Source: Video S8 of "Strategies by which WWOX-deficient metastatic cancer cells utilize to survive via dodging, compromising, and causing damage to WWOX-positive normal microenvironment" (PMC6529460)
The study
The authors place WWOX-negative and WWOX-positive cells on opposite sides of a cell-free gap, film them by time-lapse microscopy, and test which signalling pathways affect how the two populations move and respond to each other.

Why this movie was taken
It is part of the tests of MEK/ERK signalling. WWOX-negative human breast cancer cells (MDA-MB-231) and WWOX-positive mouse fibroblasts (L929) were seeded in the two reservoirs of a culture insert, which was then removed to leave a gap of about 500 µm. Only the MDA-MB-231 cells were treated with the MEK inhibitor U0126, for 40 min before the migration assay. Single greyscale transmitted-light view, with no visible fluorescent marker. In the paper's comparable figures MDA-MB-231 is on the left and L929 on the right; this is likely here but not labelled. The frame interval, total duration and scale bar are not given for this movie; the methods state 24 to 48 h of imaging in general.

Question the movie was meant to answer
When only the MDA-MB-231 cells have been exposed to the MEK inhibitor, how does each population move, and what happens if they come close to each other?

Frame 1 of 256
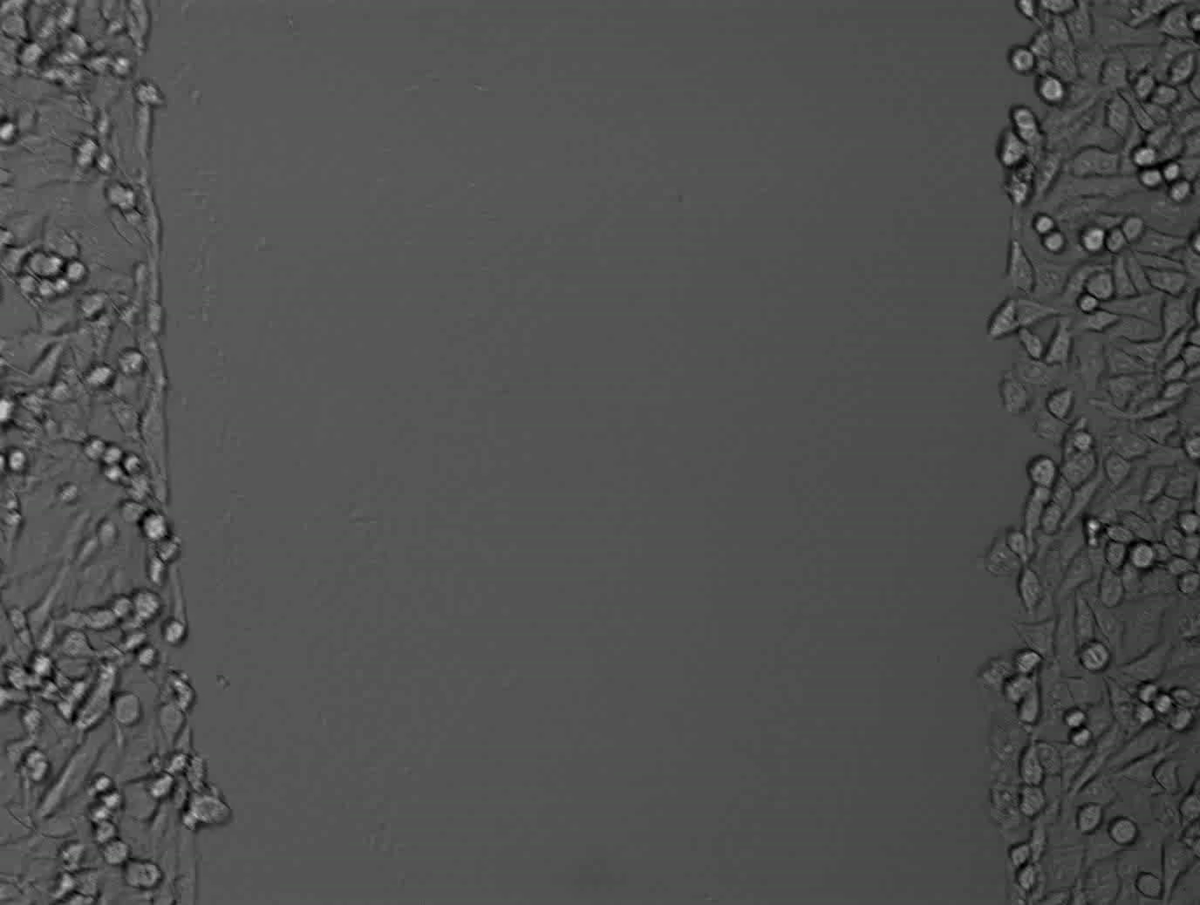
Two populations face each other across bare substrate, and neither has yet moved far into it. The left cells are probably WWOX-negative MDA-MB-231 and the right ones WWOX-positive L929 fibroblasts; nothing in the image labels them. Each cell migrates by pushing out an actin-driven lamellipodium, anchoring it through integrin adhesions and pulling up its rear with actomyosin. Opening a free edge normally biases protrusion toward the empty side. In other cells, ERK supports this cycle by phosphorylating regulators of actin assembly, adhesion turnover and myosin contraction. U0126 blocks MEK, the kinase that activates ERK, so the treated cancer cells might protrude or sense neighbours differently. The inhibitor is reversible, so pretreatment may wear off during filming.

The movie asks whether each front advances and whether approach alters movement before or after contact. At the left margin, thin, elongated cells still lie along the former insert wall, so most have not turned toward the gap. The right margin is more ragged, and a few pointed or spread cells already reach past their neighbours. Both sheets mix spread cells with bright, rounded ones, which could be dividing, poorly attached or dying. The wide gap rules out direct contact between the fronts, though secreted signals could still cross it.

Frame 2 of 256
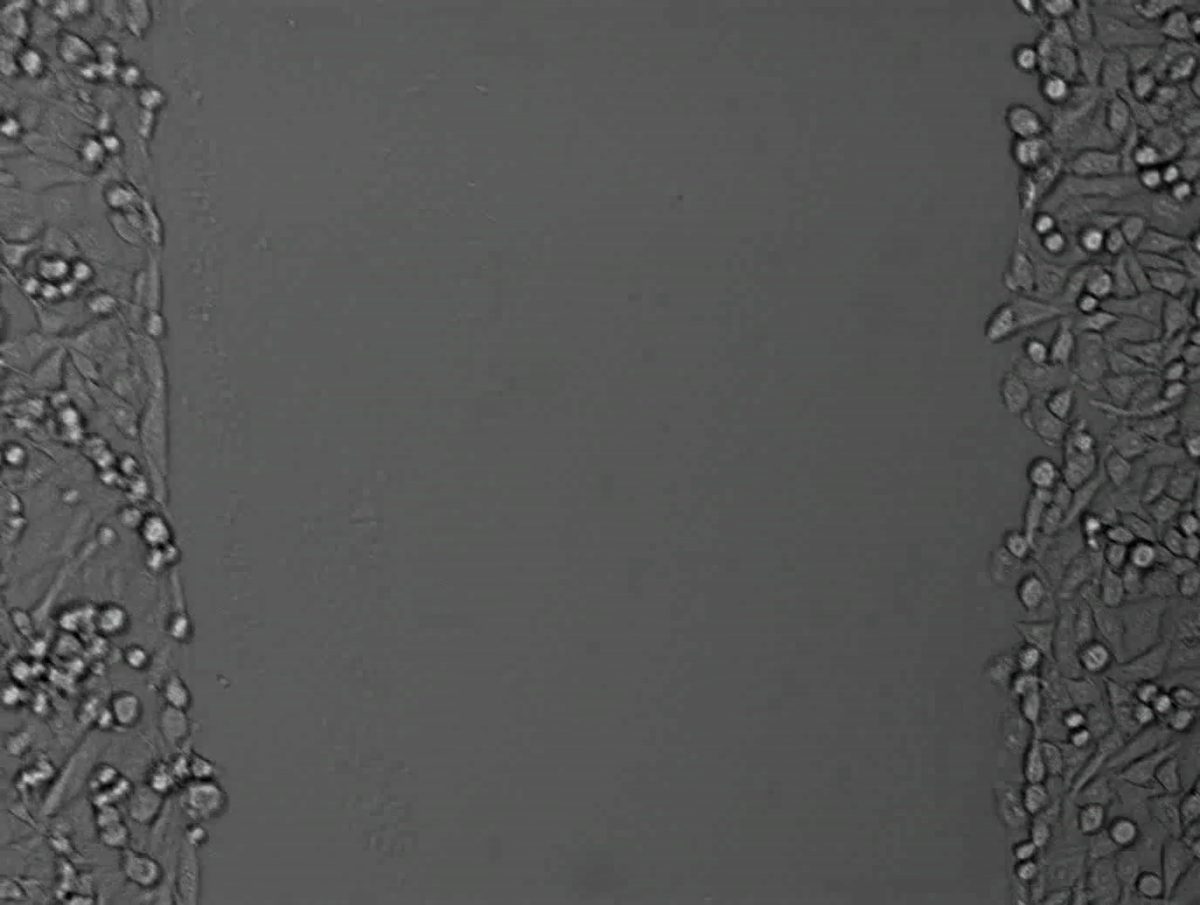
Within the left population, probably the treated MDA-MB-231, cells are rearranging behind the front rather than advancing. Several cells that formed a short chain and an elongated group now sit in a compact cluster of bright, rounded cells. At the lower margin, the cell that protrudes furthest has drawn in its irregular outline and become rounder without gaining ground. Rounding like this means that cortical actomyosin tension is outweighing adhesion to the substrate. Loosely attached cells may also be sliding over the spread ones and sticking together. Weakened adhesion from MEK inhibition could contribute, but so could disturbance from insert removal, and one interval cannot separate them.

The long cells lining the left margin stay parallel to it, so their polarity has not yet turned toward the gap. Right-hand cells hold their positions more firmly; two near the upper margin have become rounder, while the pointed cell reaching furthest forward keeps its place. Neither front has measurably narrowed the gap.

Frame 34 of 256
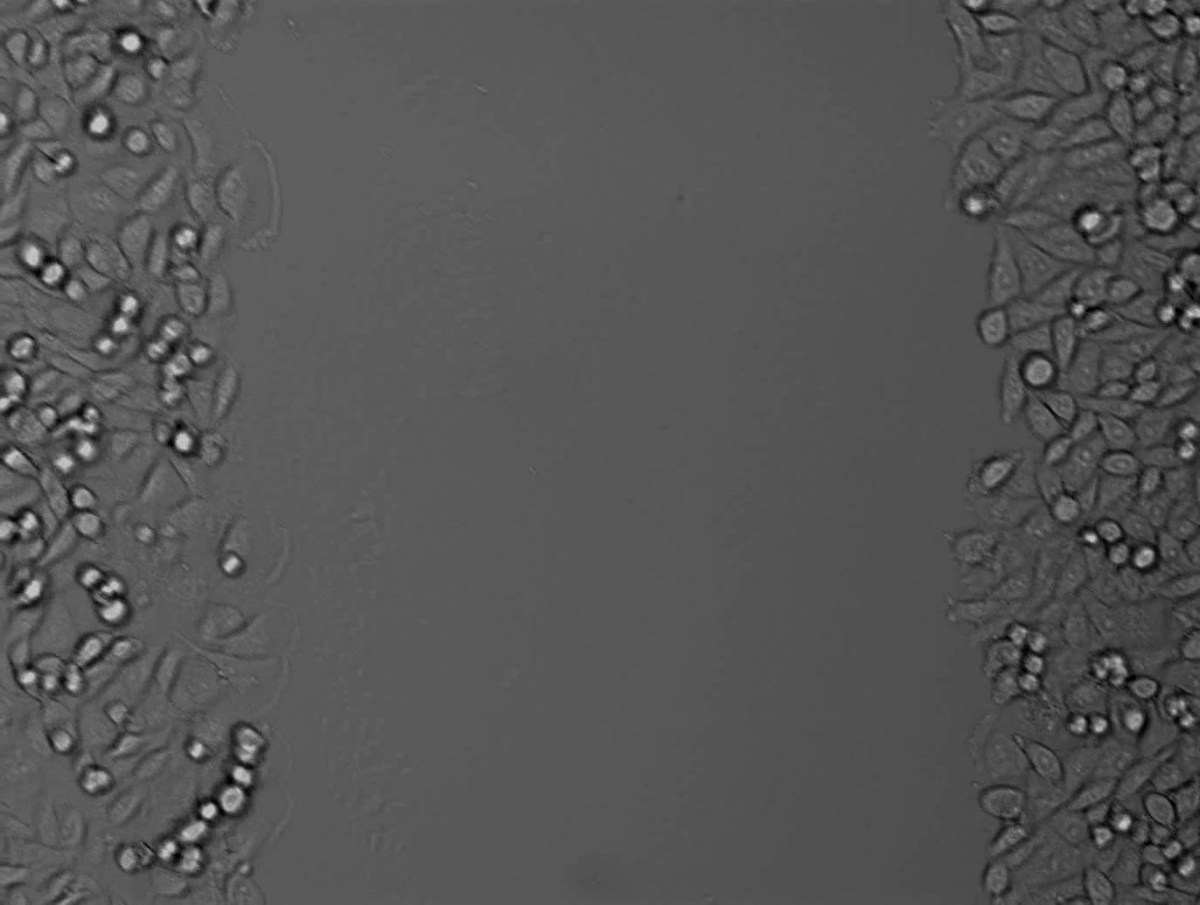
Both populations have now turned toward the free space and begun to migrate. On the left, the long cells lining the margin give way early to spread cells that push broad, fan-shaped lamellipodia outward, their thin curved rims lying well ahead of the cell bodies. These fans indicate Arp2/3-driven actin assembly and new adhesions. If these are the U0126-treated MDA-MB-231 cells, pretreatment has not abolished polarisation or protrusion. ERK activity may have recovered, or these steps may need little of it; without an untreated control, partial slowing cannot be excluded.

Rounded left cells slide and regroup into bead-like chains, one of which lengthens at the lower margin while its leading cell gains little ground. Their persistence and shifting groupings favour loosely attached cells over mitosis for most of them.

Right-hand cells flatten and advance more modestly as a denser, connected sheet with short, ruffled protrusions, overtaking the once-leading pointed cell. Most of the gap remains, so the fronts cannot yet be responding to direct contact.

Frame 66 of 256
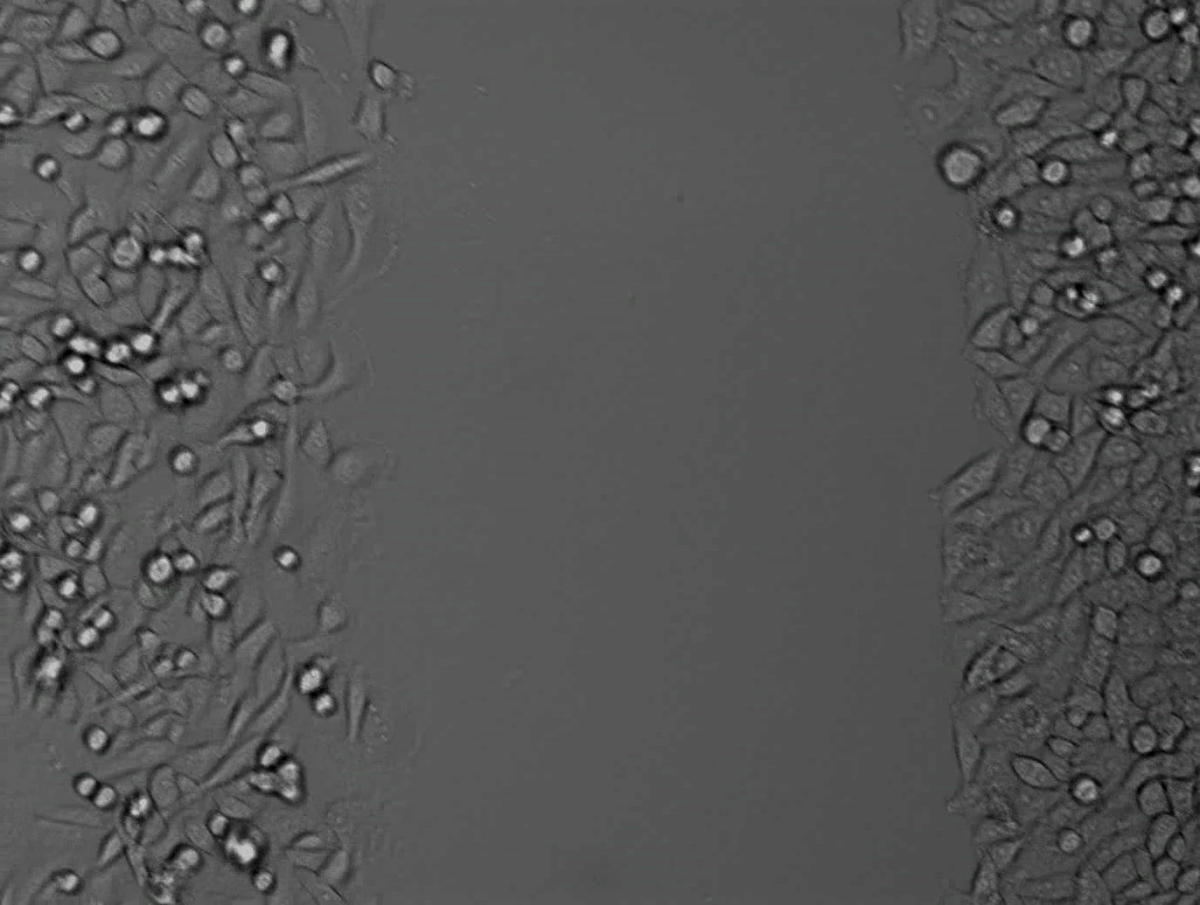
The left population, probably the treated MDA-MB-231, is now moving steadily into the gap and covers several times the distance gained by the right. Its leaders still lay down thin lamellipodia, and followers stretch and slip past one another, leaving bare substrate between them. This loose streaming suggests weak cell–cell cohesion, as is known for these mesenchymal-like cells. Whatever ERK inhibition remains is not stopping sustained migration, although its speed may still be reduced.

The bead-like chain at the lower left margin breaks into separate clumps, and spread leaders move beyond them, so the rounded cells are not driving the advance. One left cell differs: it rounds up from a spread shape into a large sphere, stays round for about ten frames, then abruptly splits into a branched group of at least three lobes. Two of these soon stay as round cells while a third flattens beside them. This is a division, possibly into three, although a round cluster touching it makes the count uncertain.

The right cells inch forward as a continuous sheet, reaching furthest near the upper margin, where a large cell has rounded up, possibly for mitosis. The fronts remain far apart, and neither shows a clear turn or retreat.

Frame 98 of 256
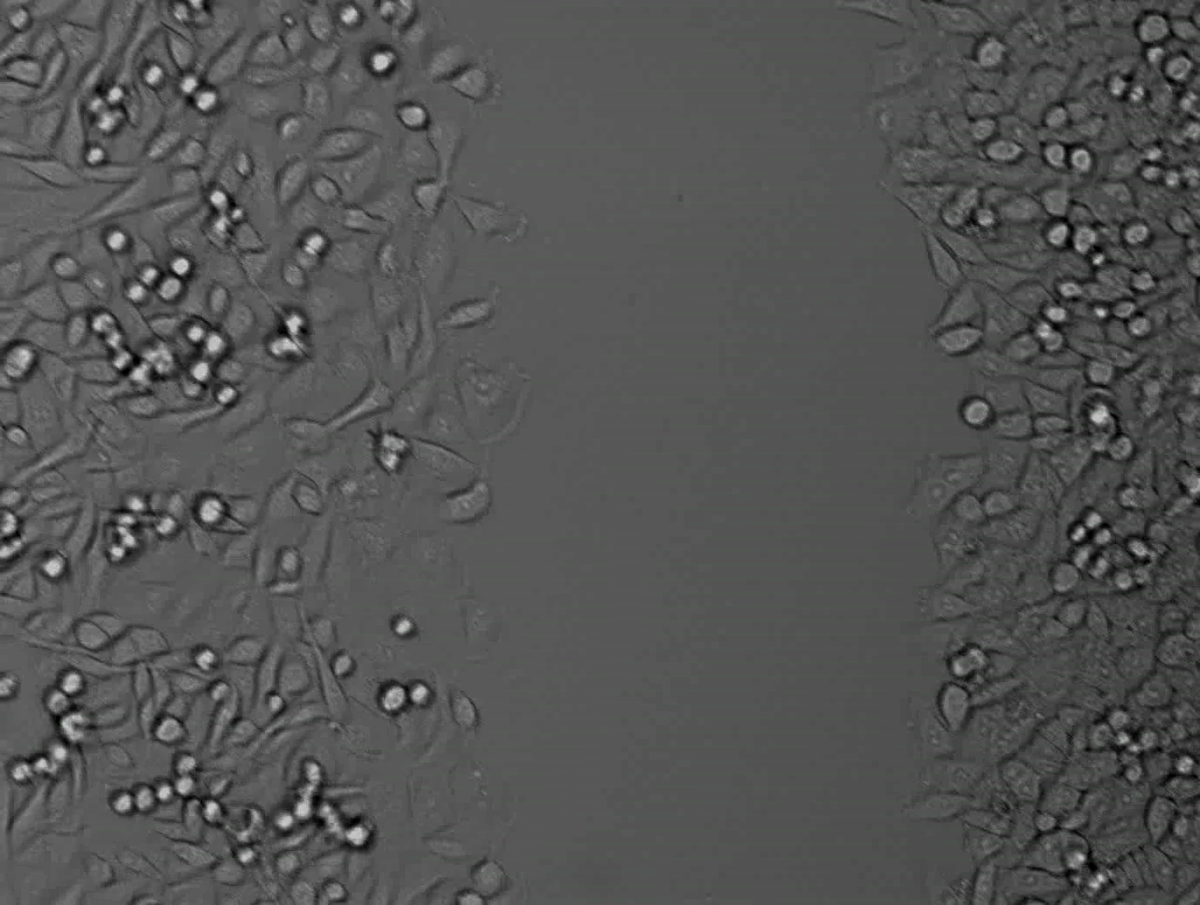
The left population, probably the treated MDA-MB-231, keeps migrating persistently and again gains a few times more ground than the right, so the gap narrows by roughly a quarter. Its leaders renew broad lamellipodia, one spreading into a near-circular fan, while elongated followers move up behind. If inhibitor effects remain, they are not bringing this advance to a halt.

Many rounded left cells travel forward with the sheet, including a lone round cell and a pair close to the front that show no visible lamellipodia. They are probably carried by thin spread cells beneath them. A small clump behind the leaders moves along too, but its outline becomes ragged and lumpy, which may mean dying cells or a changing aggregate.

On the right, the large rounded cell near the upper margin gives way to two smaller neighbours, supporting mitosis. That sheet still creeps forward through flat, short protrusions and a few pointed cells. Neither front consistently turns or retreats, so no response to the opposing population is evident yet.

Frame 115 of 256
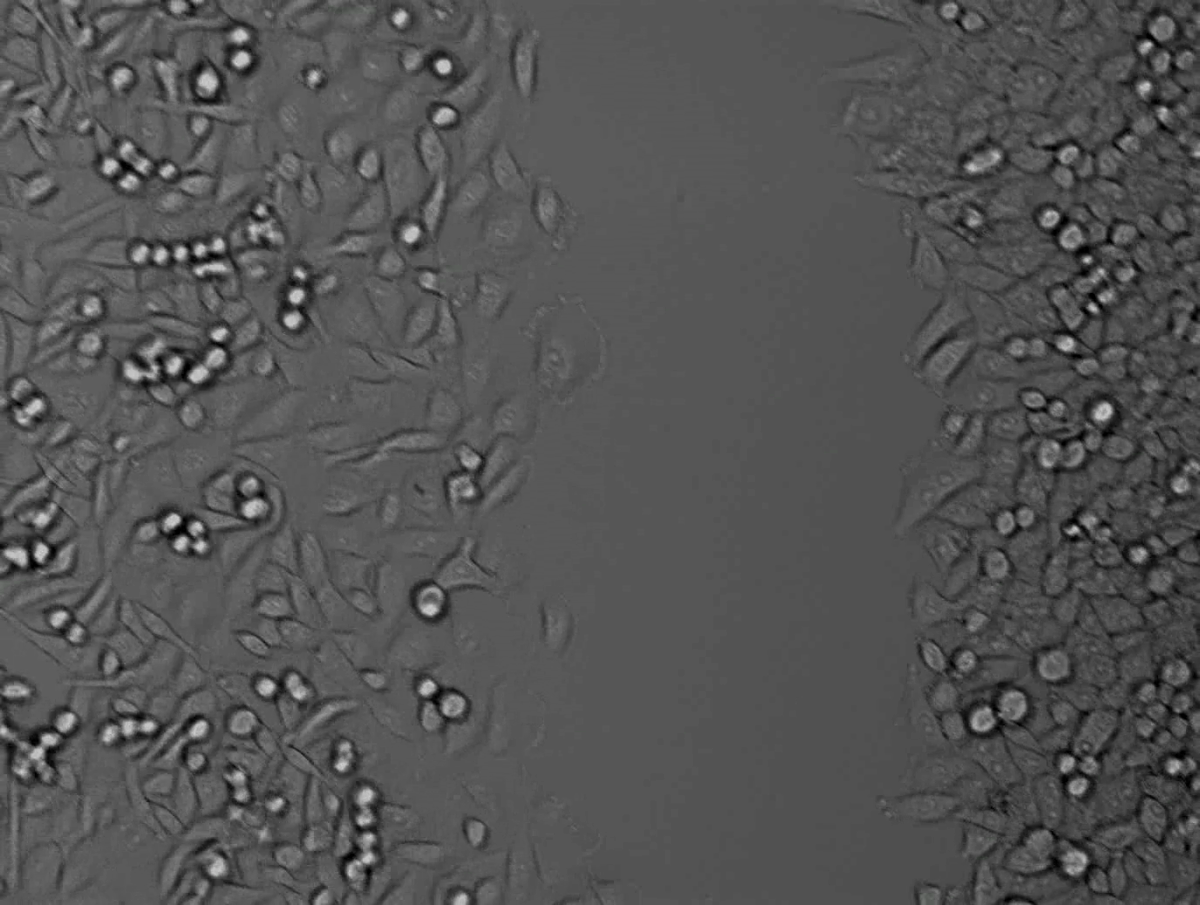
The left population, probably the treated MDA-MB-231, keeps up its advance and gains about three times the right sheet's ground, so the gap shrinks by about a further sixth. The fan-shaped leader carries its whole body forward behind a renewed, ruffling rim, so its protrusions are gripping the substrate and producing net movement. Another leader, just behind, rounds up, and two elongated cells later lie side by side there, probably after division; in that case treatment has not stopped these cells cycling.

The lone round cell seems to enlarge near the end, because a spread cell beneath it is rounding up and the small bright cell stays visible on top of the new sphere. The ragged clump changes shape yet still moves forward, which favours a shifting aggregate over disintegrating cells. Farther back, loose round cells line up in a row.

On the right, a round margin cell becomes two that flatten back into the sheet, so division also occurs there. Near the upper margin, leaders extend slender points into the gap. The fronts remain well apart, without clear avoidance or attraction.

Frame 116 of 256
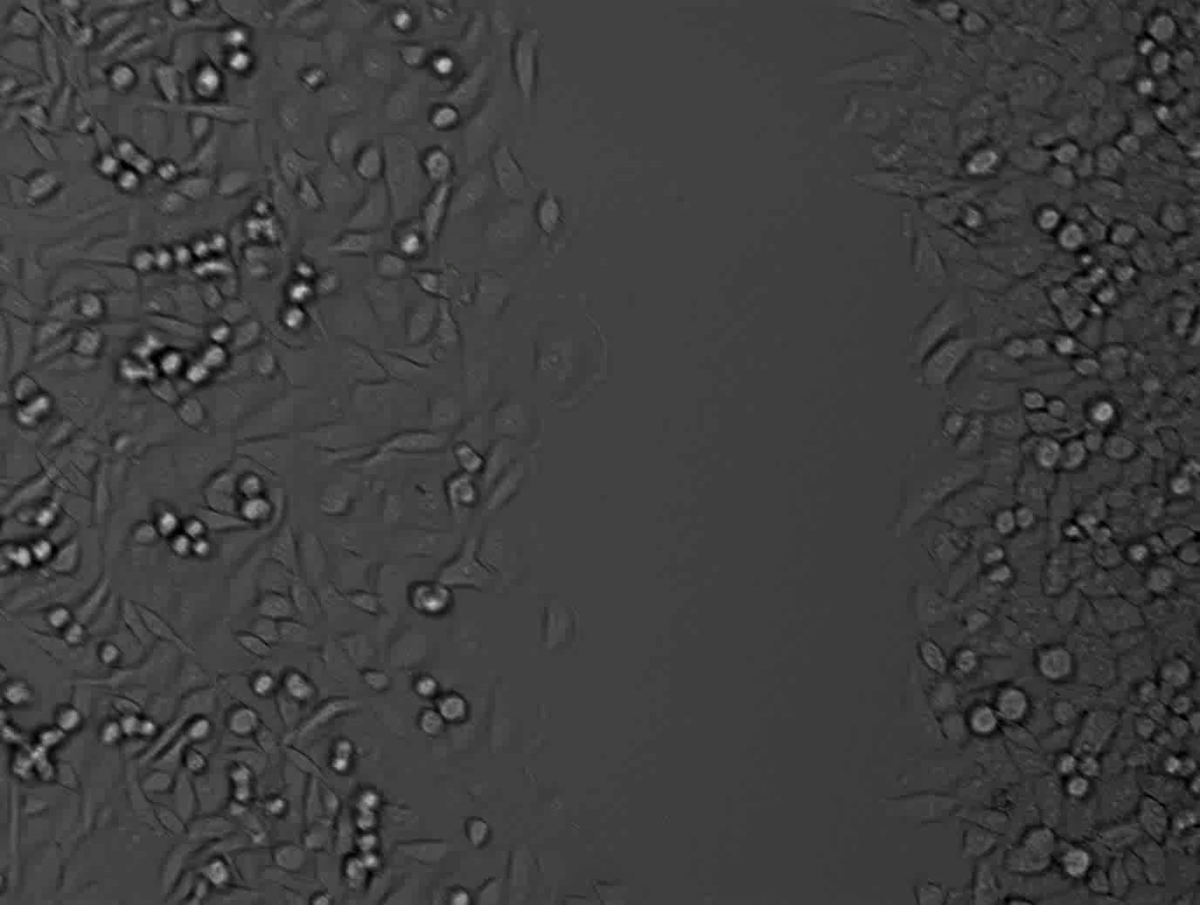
A cell in the right sheet, probably an L929 fibroblast, completes the visible part of cytokinesis. A few cell widths behind the margin, one large round cell is replaced by two smaller, closely apposed round cells in the same place. An actomyosin ring has probably pinched it in two within this single interval. The daughters have not yet flattened, so they add cells to the sheet without pushing its edge forward.

In the left population, probably the treated MDA-MB-231, the enlarged round cell behind the front broadens sideways but has not clearly separated into two. This could be anaphase elongation, or a loose cell shifting on top of a rounding one.

Neither front gains measurable ground, and the left fan-shaped leader keeps its position and spread shape. The thin rims look fainter mainly because the whole image darkens, so this is not evidence of retraction. The populations remain well apart, without contact or visible avoidance.

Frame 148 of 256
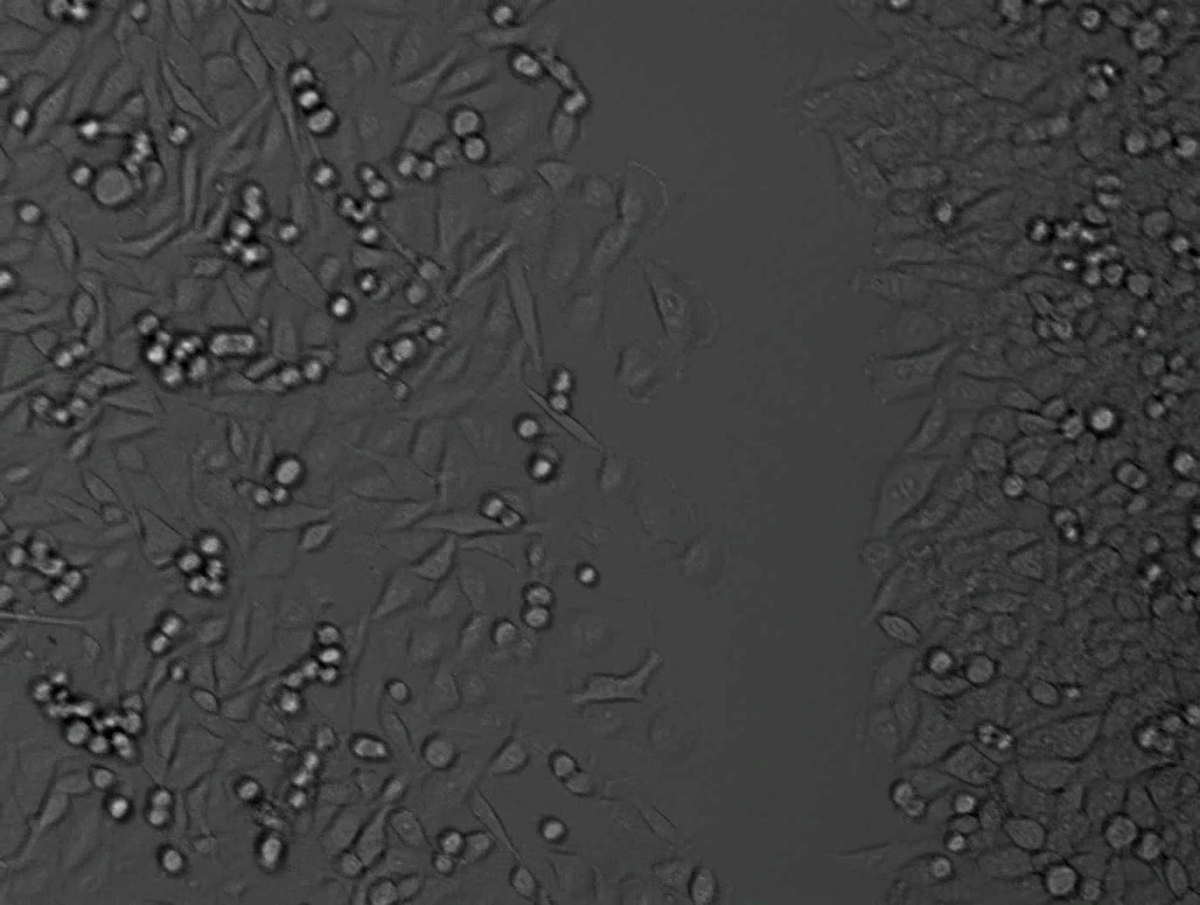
The left population, probably the treated MDA-MB-231, migrates persistently and gains about three times the right sheet's ground, shrinking the gap by nearly half. Its main leader draws into a compact spindle while still moving forward, then spreads a new thin lamellipodium, probably as rear release and contraction give way to fresh actin assembly and adhesion. Other leaders and elongated followers advance loosely beside it.

The enlarged round cell behind the front divides at the very start of this interval: two equal spheres separate with the small bright cell still perched between them. The small cell then rides beside one daughter and continues forward single and round. It was therefore a loose passenger lying on a mitotic cell, and carrying it did not prevent cytokinesis. A bead-like row farther back folds into a compact cluster. Nearby, a bright rod-shaped pair turns repeatedly without separating, which suggests stuck-together cells more than mitosis.

The right sheet advances slowly and stays connected, with large, flat cells at its edge. Near the upper margin, paired round cells appear and then flatten, probably after division. The fronts are now only a few cell lengths apart, yet neither visibly turns back or speeds toward the other.

